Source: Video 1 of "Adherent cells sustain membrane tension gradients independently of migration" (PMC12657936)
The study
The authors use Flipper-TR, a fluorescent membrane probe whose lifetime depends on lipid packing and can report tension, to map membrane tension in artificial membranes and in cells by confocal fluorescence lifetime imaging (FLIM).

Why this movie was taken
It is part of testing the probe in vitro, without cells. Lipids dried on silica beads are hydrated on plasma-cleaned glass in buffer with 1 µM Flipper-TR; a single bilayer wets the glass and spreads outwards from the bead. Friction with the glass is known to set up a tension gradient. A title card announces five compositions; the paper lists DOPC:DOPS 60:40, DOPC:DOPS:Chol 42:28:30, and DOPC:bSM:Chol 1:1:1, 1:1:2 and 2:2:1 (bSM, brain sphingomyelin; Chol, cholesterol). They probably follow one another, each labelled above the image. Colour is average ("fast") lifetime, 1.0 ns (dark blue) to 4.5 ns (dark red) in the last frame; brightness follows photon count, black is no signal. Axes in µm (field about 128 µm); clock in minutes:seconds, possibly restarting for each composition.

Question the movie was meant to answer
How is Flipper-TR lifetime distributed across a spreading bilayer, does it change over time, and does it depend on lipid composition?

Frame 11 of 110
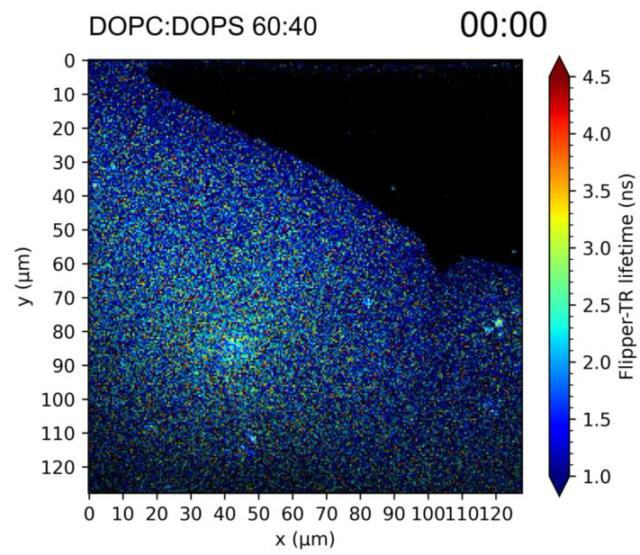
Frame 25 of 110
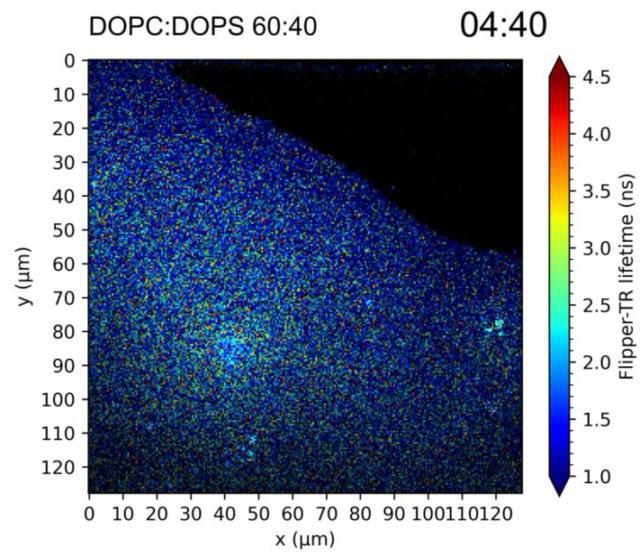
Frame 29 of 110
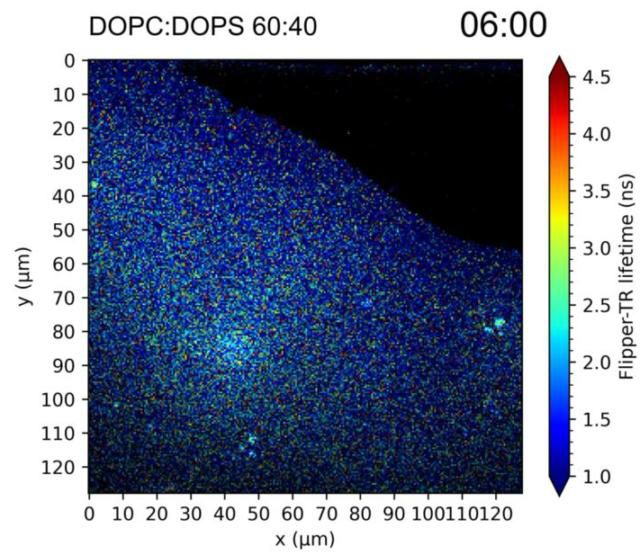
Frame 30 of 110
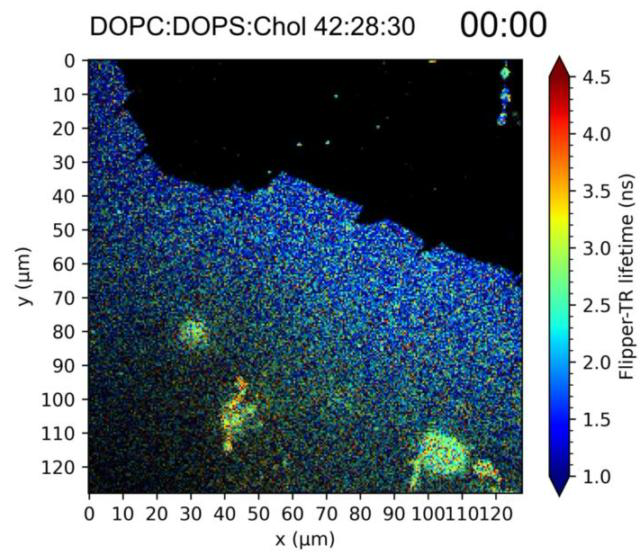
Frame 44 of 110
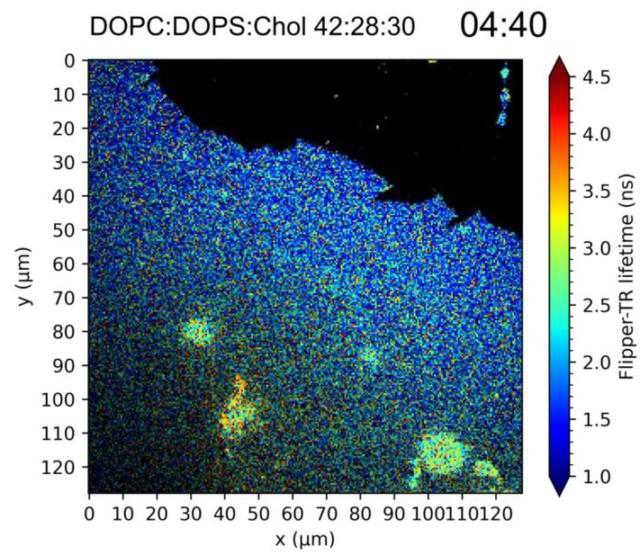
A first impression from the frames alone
The lifetime gradient reverses sign with composition and does not track sphingomyelin content alone. Frames: Flipper-TR reads shorter behind the front than inside in DOPC:DOPS, DOPC:DOPS:Chol and DOPC:bSM:Chol 2:2:1, but longer behind the front in 1:1:1 and 1:1:2. Each pattern travels with its edge. Knowledge: adhesion and friction should put the highest tension at every moving edge. Inference: if so, tension loosens packing around the probe in some mixtures and tightens it in others. The switch lies somewhere between 20% and 33% cholesterol in the sphingomyelin series. A lifetime-to-tension conversion would then need a composition-specific sign. Lipid sorting along the flow could also give this pattern.

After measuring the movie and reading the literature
Probe gradient flips sign with membrane lipid mixture
Behind the moving edge of a spreading lipid sheet, a tension-sensitive dye reads shorter lifetimes in three lipid mixtures and longer lifetimes in two others, a sign flip that the source paper already plots and explains.

A bilayer creeping over glass is pulled at its front and held back by friction, so tension should be highest at the moving edge. The first reader saw Flipper-TR respond there in opposite directions depending on the lipids. That is real, and already in the source paper. The cause is not testable in the movie, which measures neither tension nor composition.

I decoded lifetime from colour and measured it against distance from the edge. Compared with 50-60 µm behind, the front is shorter in DOPC:DOPS (-0.25 ns), DOPC:DOPS:Chol (-0.41) and DOPC:bSM:Chol 2:2:1 (-0.49), and longer in 1:1:1 (+0.62) and 1:1:2 (+0.54). The sign holds in 100 of 100 frames and 83 of 83 edge sectors, but each mixture is one patch. The pattern moves with the edge in 4 of 5; in DOPC:DOPS the edge moved too little to tell. Brightness matching keeps the sign in the three dim mixtures, though it shrinks the 2:2:1 difference; it says little about the two saturated ones. A crop error that favoured the finding was found and removed.

The paper says that mixtures far from demixing read lower at the front and mixtures near it are inverted, and proposes tension-induced ordered domains. Fig. 1e plots the front-rear difference for all five mixtures; some points in the negative mixtures sit slightly above zero, and Fig. 1f shows slopes near zero at low speed. A bulky tracer gathers at the front in DOPC:DOPS and 2:2:1 and avoids it in 1:1:1 and 1:1:2. The rule is older: a 2018 paper reports that tension lowers Flipper lifetime in homogeneous membranes and raises it in phase-separating ones. Lipid sorting along the flow remains possible.

The remaining puzzle is 2:2:1, with the most sphingomyelin yet the sign of a fluid sheet. The authors tell reviewers that it separates completely in vesicles and hypothesise that only its disordered phase wets the glass. Its short lifetimes fit, although they lie well below the 4.18 ns listed for disordered domains in 1:1:1 vesicles, possibly a difference in estimator. If the sheet is not the recipe, the reader's threshold between 20% and 33% cholesterol cannot be read from these data; DOPC:DOPS:Chol at 30% is negative anyway.

The text cites this video where it says gradients vanish as spreading stops. Here the fronts keep moving: four gradients ease by 9-25%, one does not, and a nearly stationary patch keeps a weak gradient.

Verdict: observation confirmed; reported, plotted and explained by the authors, with a known precedent.

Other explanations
1. Lipid sorting along the flow without a local tension response (about 25%; may coexist). For: a tracer sorts with distance, in opposite senses in the two classes. Against: both signs occur in vesicles without spreading flow (second-hand). The movie cannot separate the two, and slope falling with speed (Fig. 1f) fits both. Needed test: composition mapping; cannot be run here.
2. Photon-count or background artefact (under 5%). Against: matched brightness in 3 of 3 dim mixtures, covariate in 5 of 5, glass brightness at most 0.002, and DOPS:Chol brightest where its lifetime is shortest. Limit: raw photon counts unavailable; display saturated in two mixtures.
3. Lipid deposits or multilayers raising the interior (about 5% as main cause). For: deposits visible in both DOPS mixtures. Against: sign remained after masking and in every sector; invisible multilayers cannot be excluded.
4. First reader's cholesterol threshold between 20% and 33% (weak). Only three bSM recipes were sampled, DOPC:DOPS:Chol has 30% cholesterol and is negative, and the 2:2:1 sheet may not have its nominal composition.

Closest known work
PMC12657936 (source, opened): same sheets, same sign flip, replicated and explained. PMC6333237 (opened): reports from earlier work that raising tension linearly decreases Flipper lifetime in homogeneous model membranes and linearly increases it in phase-separating membranes and cells; same rule, but by osmotic shock and aspiration, not a spreading sheet. PMC4197780 (abstract only, not opened): membrane tension promotes domain formation in vesicles. Left as new: nothing in the sign flip itself.

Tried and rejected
First decoding included white margin below the axes, biasing interior values towards mid-scale, in the finding's favour in all mixtures; noticed from a 0.42 'empty' brightness, corrected in a check, sign unchanged. Brightness, background and visible deposits tested as causes and rejected. Vanishing of the gradient within the movie looked for, not seen. Travel with the edge tested in a check: 4 of 5, DOPC:DOPS inconclusive. The reader's refutation test (both signs within one mixture) is met only by small differences near zero in Fig. 1e,f. Five searches found no closer independent paper on spreading sheets.

